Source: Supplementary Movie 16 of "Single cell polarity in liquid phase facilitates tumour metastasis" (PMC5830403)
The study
The authors examine whether detached, non-migrating tumour cells are polarised, meaning that ezrin is concentrated in one continuous region covering less than half of the cell outline, and test what role this has in metastasis.

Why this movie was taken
It belongs to an adhesion assay comparing single cells within one untreated population, sorted by their polarisation state at time 0. Two human SkMel2 melanoma cells expressing ezrin-GFP, one polarised and one unpolarised at the start, settle onto a plastic surface. The only signal is ezrin-GFP, displayed in a black-red-yellow-white colour scale (apparently brighter means more signal; no colour key is given). Single panel: each frame is a 2D projection of a confocal stack (the methods give 30 µm stacks), with an x/y/z axis symbol at top left. One stack per minute; the printed clock runs from 0 to 89 min. The description gives a 10 µm scale bar, but no labelled bar is evident in the first and last frames.

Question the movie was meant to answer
How do the outline, area and ezrin distribution of each cell change over time on the surface, and do the two cells differ?

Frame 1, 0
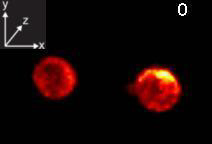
These are two detached human melanoma cells settling onto plastic, and the reporter follows ezrin, the protein that ties the plasma membrane to the actin cortex beneath it. In other cells, ezrin opens when it binds PIP2 and is phosphorylated near its C-terminus, then bridges membrane proteins to F-actin. Where it accumulates, the membrane is usually firmly tethered and often folded or carrying microvilli. Attachment normally begins when integrins engage surface-adsorbed matrix; actin polymerisation then pushes the membrane outward and the sphere flattens. The experiment asks whether a cell that already has an ezrin pole makes this transition differently from one that does not.

Both cells are still round and similar in width, so neither has visibly spread. The unpolarised cell carries ezrin around its whole rim at a modest, fairly even level, with a dimmer interior. The polarised cell concentrates ezrin in one continuous cap over well under half its outline, strongest in a single patch, while the rest of its cortex keeps a lower level. A faint bulge beside the cap's weaker end may be a bleb with little ezrin. Ezrin-GFP reports total ezrin, not its active form, and the projection cannot show whether the cap faces the plastic.

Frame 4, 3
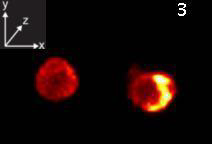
The polarised cell has reoriented or redistributed its ezrin cortex within three minutes, while neither cell has spread. Its cap stayed compact for the first minute, then reached around one flank as separate patches that merged into a crescent along nearly half the outline. The opposite cortex now looks dimmer.

This is too fast for new protein synthesis. Cortical flow or recruitment from the cytoplasm could extend the cap, but the cell may also be rolling because it is still loosely attached: cap and faint bulge have shifted the same way around the outline. Part of the crescent now lies inside the rim, so that stretch probably covers an upper or lower face. Rolling and redistribution may both contribute.

The dim bulge remains roughly opposite the cap and changes shape, consistent with a bleb where the membrane is less firmly tethered. The unpolarised cell builds no pole; its outline varies only slightly at a similar area.

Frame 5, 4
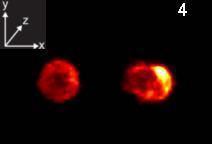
The polarised cell loses its round outline within a minute: it lengthens, and a broad ezrin-poor lobe with a dim interior now stands out on the side away from the cap, set off from the body by an indentation on one flank. Its projected area does not grow, so this is a change of shape or of viewing angle, not spreading. A large bleb would fit, with contractile cortex squeezing contents out where tethering is weak; rotation that brings an existing lobe into profile would fit as well. Parts of the lobe's edge already carry moderate ezrin. In other blebbing cells a cortex reassembles beneath the bleb membrane and contracts it (PMC3989058), so that may be starting here.

The cap has shortened again, its far arm fading to an isolated weaker patch, so the long crescent was transient. The remaining cap now lies on the rim and the cell has shifted position, which supports rolling on a loose attachment, although ezrin may also have left the fading arm.

The unpolarised cell stays round, with ezrin around its rim and no pole.

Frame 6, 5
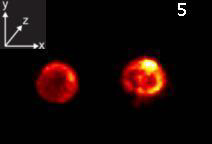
The polarised cell regains a round, more compact outline within a minute, with a slightly smaller projected area, so the ezrin-poor lobe was not the start of spreading. It may have been a bleb that is now being pulled back: in other blebbing cells, a cortex reassembles beneath the naked membrane and its contraction retracts the bleb. Moderate ezrin now lines more of the lobe's edge, as that would predict. An internal band still seems to divide a dim lobe from the cell body, however, so the lobe may instead have rotated over or under the body, which would also shorten the outline in projection.

The pole persists through this shape change. Its strongest patch is more compact and has shifted along the rim, with a thinner ezrin arc trailing around the flank, so rolling and cortical flow both remain possible. A faint, ezrin-poor extension now projects beyond the body near the former indentation; it could be a new bleb or an early thin protrusion.

The unpolarised cell stays round, with a small ezrin-richer stretch on one flank that is too slight to call a pole.

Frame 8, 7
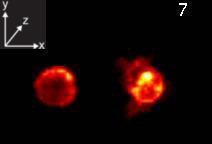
The polarised cell now extends faint, ragged protrusions from two places on its ezrin-poor side, probably its first attempt to spread. The extension seen at clock 5 has persisted, broadened and then lengthened into a tapered projection, and a second has appeared beyond the dim lobe. Lasting for minutes and having uneven edges fit thin, actin-driven sheets better than round blebs, although irregular blebbing remains possible and adhesion itself is not visible. Their weak signal could reflect thinness as well as little ezrin.

The strongest ezrin patch stayed on the rim for the first minute, then shrank and came to lie inside the outline, while ezrin brightened along the border between body and lobe. The cell may have tilted, carrying the pole onto its upper or lower face, or cortical flow may have moved it. The lobe's persistence favours rotation over retraction as the reason the outline rounded up at clock 5.

The unpolarised cell remains unspread, but its ezrin-richer arc has persisted, so it is mildly asymmetric.

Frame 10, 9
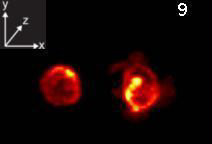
The polarised cell is now pushing thin protrusions out around much of its perimeter, which strengthens the case that it has begun to spread on the plastic. A faint veil beyond the flank opposite the ezrin band widened over both minutes, the tapered projection became a short, broad skirt, and an arm and lobe extend past the former bleb side. This many-sided pattern fits actin-driven sheets, as in early isotropic spreading of other cells, though faint blebs are not excluded. A small protrusion also lies beside the ezrin-rich flank, so protrusion is not confined to the ezrin-poor side, as I suggested at clock 7.

The body and dim lobe now share a smoother oval outline. Ezrin linked into a band from the inner patch to the rim, while the patch on the opposite rim faded; cortical flow or rotation could explain this.

The unpolarised cell stays round without protrusions, but its ezrin-richer arc has condensed into a small, brighter patch, perhaps an incipient pole.

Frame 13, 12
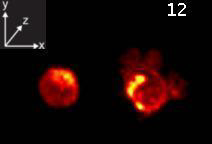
The polarised cell keeps spreading, and its protrusions now lie mainly away from its ezrin-rich flank. The veil on the lobe side widens each minute and by clock 12 forms two broad lobes, while the one on the far flank reaches further and gains a small ezrin spot. The narrow side arm shortens and is lost or absorbed, the small protrusion beside the ezrin band disappears, and the skirt shrinks, so individual protrusions turn over while the total reach grows. This fits actin-driven sheets probing the plastic, although the rounded lobes could still be blebs. The ezrin band breaks and rejoins on the same flank, so the cell is probably rolling less, perhaps because it is now anchored. Firm membrane-cortex tethering there may disfavour protrusion.

The unpolarised cell remains round and unspread, but its patch lengthens into a rim arc, then broadens inward into a cap. This strengthens the case for a forming pole, with rotation possibly contributing; having a cap has not yet brought visible spreading.

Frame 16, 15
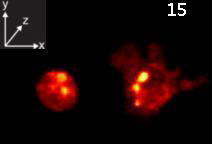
The polarised cell is turning from a sphere with protrusions into a flatter, angular cell. Its smooth cortical ring grows indistinct and the body becomes polygonal by clock 14, as if the cortex is being remodelled and pulled toward outlying contacts. One broad lobe moves outward while its neighbour narrows, and the far-flank veil becomes a long, tapering arm still carrying its ezrin spot. That shape fits an actin-supported extension, perhaps anchored near its tip, better than a bleb.

The ezrin band links to the lower patch at clock 14, then breaks into three spots a minute later, on the same flank, which supports anchorage over rolling. A faint skirt now lies outside these spots, so the ezrin-rich flank is not barred from protruding, as I suggested at clock 12.

The unpolarised cell stays round and unspread. Its cap becomes two parallel bands, blurs, then resolves into two spots, one well inside the outline; its ezrin asymmetry persists but is unsettled, through reorganisation or rotation.

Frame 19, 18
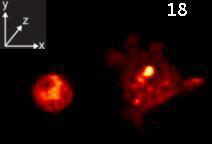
The polarised cell is flattening onto the plastic, its projected area now about 1.7 times the starting value, and its ezrin pole is collapsing into one compact patch. The body has become a broad, dim polygon, as expected when cortex and cytoplasm spread into a thinner layer. The broad lobe splits in two, giving three separate projections on that side, while a new foot grows beyond the lowest ezrin spot from clock 16. A nearly straight edge now runs from near this foot toward the far arm, suggesting cortex under tension between two anchored points. The arm becomes continuous, then concentrates ezrin in its outer half.

The strongest patch persists but lies further inside the outline, while the middle and lower spots fade. Ezrin may be dispersing, or the patch may be left on the upper face as the edge advances. In another SkMel2 cell of this study, filmed from the side, a rim cap broke into spots and moved to the top of the cell as it spread, which favours the second.

The unpolarised cell stays round and has lost about 14% of its projected area since clock 0, so it is compacting or being seen more sharply, not spreading. Its two spots join into a bent band that crosses its face as the cell shifts away from its neighbour, which favours rolling on a weak attachment, with cortical reorganisation also likely.

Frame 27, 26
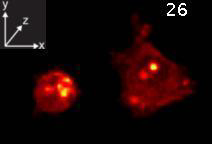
The polarised cell has consolidated into a tensed, roughly quadrilateral cell nearly twice its starting area, with a more uniform ezrin signal across its interior. Its flanks are straight to slightly concave between corners, as expected when contractile cortex pulls on a few firm attachments. The far arm draws in by clock 21, its ezrin condensing into a spot that the advancing body then reaches; this weakens my suggestion at clock 15 of anchorage at its tip. Of the three lobes, one becomes a longer, narrow, ragged projection, one persists as a faint corner and the third is lost or absorbed. The foot gains ezrin, then draws in slightly.

The pole remnant becomes smaller, rounder and weaker, with a faint neighbouring patch. Its stable place inside the outline suggests it sits over the cell body, probably on the upper face.

The unpolarised cell begins to enlarge, regaining its starting area by about clock 24. It keeps rearranging its ezrin between bands and spots, and at clocks 25–26 its outline becomes less regular, with faint points: possibly its first protrusions, and so perhaps its first hold on the plastic.

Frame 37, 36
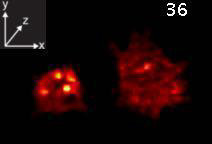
The polarised cell has moved from pulling between a few corners to probing with many short protrusions, while its ezrin pole keeps dispersing. Its straight lower flank turns ragged by clock 28, and short projections then come and go around most of the edge, fitting local actin assembly and retraction. The long projection shortens into a broad lobe. Total reach changes little, so the tensed quadrilateral was a passing stage. The pole remnant loses about a third of its peak signal as weak ezrin spots appear near the margin. The neighbour's spots stay bright, which argues against bleaching; ezrin probably detaches from the old pole, although thinning of the cell may contribute.

The unpolarised cell now begins to attach and spread: its area is about 15% above the starting value and a third above its minimum. Its ezrin resolves into three, then four separate spots that hold a similar arrangement from clock 31, so it is probably rolling less. By clock 36 a thin, dim skirt has grown out along one edge, which runs straight between two pointed corners, as if anchored there. The spots stay on the thicker part of the cell, away from this skirt. Separate spots are not a single pole, which weakens my suggestion at clock 12.

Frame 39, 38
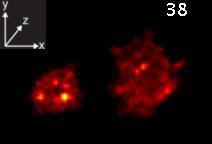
The unpolarised cell is still reshaping its cortex while holding the area it has gained. Its four ezrin spots move together toward the straight edge over both minutes, and the two on the far side come to lie inside the outline, with dim cortex and a new blunt corner beyond them. Rolling toward that edge would explain this, as would cortical flow or a thin margin advancing past the spots; because the outline does not shift with the spots, flow or advance seems likelier. Those two spots fade while the brightest persists, so ezrin is probably leaving those sites selectively. The pointed corner nearer its neighbour draws in, so the anchorage I suggested there at clock 36 was weak or temporary.

The polarised cell keeps turning over its protrusions. Its far flank retracts several short projections into a smoother edge lined by an ezrin-rich band, leaving one narrow projection above it, while ezrin gathers at a projection facing the neighbour. The pole remnant splits into two small spots, continuing its dispersal.

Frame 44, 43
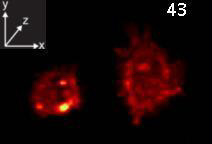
The polarised cell is stretching along one axis and separating into a thicker body with a thin margin. Its projection toward the neighbour lengthens until clock 40, then withdraws as ezrin gathers along that flank. From clock 40 a narrow foot grows below, while the opposite end becomes forked and reaches further. By clock 43 ezrin bands line both flanks, with a faint sheet beyond the far one. This fits actin-driven extension outside a contractile cortex at the body's edge, although the bands may partly reflect thickness. The pole remnant is again a single, dimmer patch, so the split at clock 38 was temporary.

The unpolarised cell is gathering ezrin along its straight edge while its area creeps up by about 5%. The two spots nearest that edge reach the rim, and the brighter extends into an arc up the flank facing its neighbour. The main spot on the other side only slides sideways; rolling should carry it toward the edge too, so cortical flow or local exchange remains the likelier explanation. A pole may be emerging, though separate spots remain.

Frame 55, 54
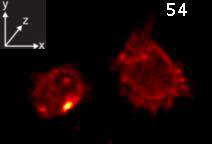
The polarised cell has abandoned the stretch along one axis and spread its margin more evenly, so the elongation at clock 43 was temporary. It withdraws its lower foot by clock 45, rounds its body within an ezrin-rich ring, then loses that ring. Two ezrin-rich lobes push toward the neighbour by clock 50 and are largely drawn back by clock 54. The lower edge is now serrated by short projections, while the upper far flank is straight, fitting local actin assembly beside cortex under tension. The pole remnant lengthens into a band, then breaks into spots no stronger than those at the margin: the original pole is essentially gone. In other spreading cells an actin- and moesin-rich domain on the upper surface likewise lasts through spreading and disappears once the cell is flat (PMC3426669), so this may be a normal end to the pole.

The unpolarised cell keeps spreading slowly, to about 1.4 times its starting area. Its straight, ezrin-lined edge curves out after about clock 50, so that edge was a passing shape and the cell's hold on the plastic has outlasted it. Its upper spot and the weaker one on that edge fade while one patch on the flank facing its neighbour stays strong. Selective loss elsewhere has thus left a single ezrin-rich region, a pole in form, though rotation may contribute.

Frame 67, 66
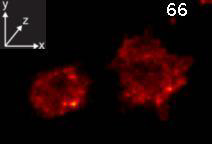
The polarised cell remains spread and keeps replacing its protrusions; its area peaks near clock 60 at about 2.2 times the start and then slips back, so it now seems to be exploring the plastic rather than still flattening. A narrow projection at its upper end lengthens until clock 58, then is drawn back as ezrin brightens in the lobe beside it; a foot emerges from the lower margin by clock 66. The straight upper far edge gives way to a concave one beside a new corner, as if contractile cortex were pulling between different contacts. Ezrin flares in small marginal spots, mostly moving on within minutes, which fits local recruitment during membrane turnover, not a rebuilt pole.

The unpolarised cell has spread to about 1.5 times its starting area by clock 62, becoming oval, and holds most of that gain. Its strong ezrin patch keeps its place but weakens and splits by clock 66, while the weaker spot on the former straight edge disperses and the rim becomes more even. This weakens the pole I described at clock 54. The patch's fixed position and the cell's much smaller shifts than in the first minutes argue against rolling, so the cell is now attached. It extends one short point toward its neighbour around clock 60, then largely withdraws it, so its spreading comes from its whole margin and not from lasting protrusions.

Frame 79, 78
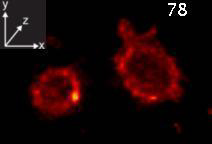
The polarised cell is gathering its cortex around a narrower body while keeping reach at its upper end, so its total area hardly changes. Until clock 70 it still probes widely, with a long upper projection, an ezrin-tipped corner on the far flank and two lower feet. The feet then shorten into ezrin-rich spots, and by clock 78 a smoother oval body remains, lined by a nearly continuous ezrin rim. Two projections persist above from clock 72, one becoming blunt-ended. Contractile cortex probably draws in the flanks while actin supports these projections; the earlier body ring at clock 54 was temporary, so this may be too.

The unpolarised cell becomes rounder and gives back a little of the area it had gained, remaining about a third larger than at the start. Its split patch re-forms on the flank facing its neighbour, brightens and, by clock 78, joins an arc up that flank. This revives the pole I doubted at clock 66, now in a cell that is modestly spread. Both rims sharpen together after clock 74, so a focus shift may exaggerate the ring pattern.

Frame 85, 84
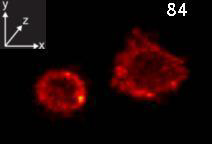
The polarised cell gives up its narrow, ringed form almost at once and spreads its margin sideways again, so the gathering at clock 78 was temporary, as suspected. Its ezrin rim breaks up within a minute. A veil, then a narrow projection by clock 81, extends toward the neighbour, and a lower foot forms; both are soon drawn back. The longer upper projection shortens into an ezrin-rich knob by clock 81–82, which then fades as a thinner tip appears beside it. In endothelial cells, Rho activates ezrin-family proteins at retracting edges just before myosin contracts them (PMC11378911), so this knob could be cortex being tethered for retraction, or simply folded membrane. By clock 84 the cell is roughly triangular, with a straight edge between its upper tip and a new far corner, probably contractile cortex under tension between contacts.

The unpolarised cell stays round and modestly spread, without widening further. Its patch stays on the same flank but dims, and its arc merges into a more even rim, so the pole I revived at clock 78 is again only a small spot. The cell and patch creep together slightly toward the neighbour, without the jumps of the first minutes, consistent with an attachment that can still slip.

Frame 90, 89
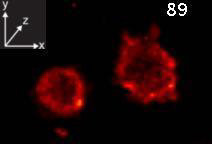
The polarised cell releases its triangular shape within about two minutes, so the far-corner contact I proposed at clock 84 was brief at best. That corner draws in by clock 86, leaving a narrow projection that shortens into an ezrin-containing knob and merges into an ezrin-rich rim by clock 89. This sequence supports cortex rebuilding or membrane folding during retraction. Two separate projections replace the single upper tip and persist, while a lower foot forms on the far side, probably driven by local actin assembly. Ezrin flares on the lower flank at clock 87, then fades, so no pole is rebuilt.

The unpolarised cell stays round and no wider, its small patch sliding slightly along the rim and dimming only in the last minute. The fragment beside it drifted in from outside the field.

Over 89 minutes, the initially polarised cell spread early to about twice its area and lost its pole. The other first compacted, then spread late and less, ending about a third larger, smooth-edged and with one small ezrin patch that had stayed on the same flank for over 40 minutes. The difference fits polarity speeding attachment and spreading, but one pair cannot show causation.

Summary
Ezrin links the plasma membrane to cortical actin. In detached cells it can gather in a pole, while attachment normally requires integrin contacts and actin-driven flattening. At clock 0 both melanoma cells were round, one with an ezrin cap and one with a fairly even rim. The polarised cell changed shape without gaining area at clock 4, extended ragged protrusions by 7, and was a flat polygon by 18–26, probably as contractile cortex pulled between contacts. Its cap shrank to a compact patch over the cell body, dimmed steadily from about 20, and matched the margin by about 48. It then stayed spread until 89, replacing protrusions within minutes. The initially unpolarised cell stayed round, compacting by about 14% until 17, then spread slowly from about 24 to a maximum near 62, with a smooth outline and few protrusions. Its ezrin formed an arc by 7, a cap at 12, separate spots by 26–36, and from about 43 one dominant patch that stayed on the same flank while its strength rose and fell. Its shifts in position shrank as it spread, so it attached too, later.

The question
The two cells differ in timing, extent and shape. The polarised cell lost its round outline by clock 7 and became angular, then ragged. Its projected area passed 1.4 times the starting value by 11–12, reached about 1.9 by 26, peaked near 2.2 at 60 and was about 1.9–2.0 near the end, while its single pole gave way to marginal ezrin spots and bands. The other cell reached 1.4 times only around 54, peaked near 1.5 and ended about 1.3–1.4, still smooth and rounded. The movie therefore answers the descriptive question clearly for this pair, with a delay of roughly 40 minutes, but only partly addresses whether polarity promotes attachment: there is one cell of each kind, adhesion is unlabelled, and other differences between the cells could explain the result. A later review reports that polarity enhances attachment and advances adhesion across tumour cells (PMC6744547), which this pair fits.

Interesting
First, the pole outlasts the start of spreading, then disperses. In another SkMel2 cell of this study, seen from the side, the pole moves to the top during spreading, and in several other cell types an actin- and moesin-rich domain on the upper surface disappears once cells are flat (PMC3426669). The pole may therefore help start spreading and then be dismantled. The loss is fairly certain, since the neighbour's spots stay bright, though thinning may contribute; its cause is uncertain. Photoconverting ezrin at the pole, with side views, would show where it goes.

Second, ezrin often brightens in shrinking projections (for example 81–82 and 86–89). Rho activates ezrin-family proteins during retraction in endothelial cells (PMC11378911), so this could be cortex tethered for pulling, or merely folded membrane. Confidence is moderate. Imaging ezrin with actin and membrane markers, and inhibiting ezrin phosphorylation, would separate these.

Third, the unpolarised cell does not spread when it has a cap at 12, yet spreads slowly while its ezrin gathers into one patch between 36 and 54. Its new asymmetry may have helped attachment, or attachment may have produced it; another unpolarised SkMel2 cell of this study also builds a pole while settling. Confidence is low because rotation can mimic redistribution. Tracking many cells in three dimensions with a contact-sensitive label, or inducing poles acutely, would test this.

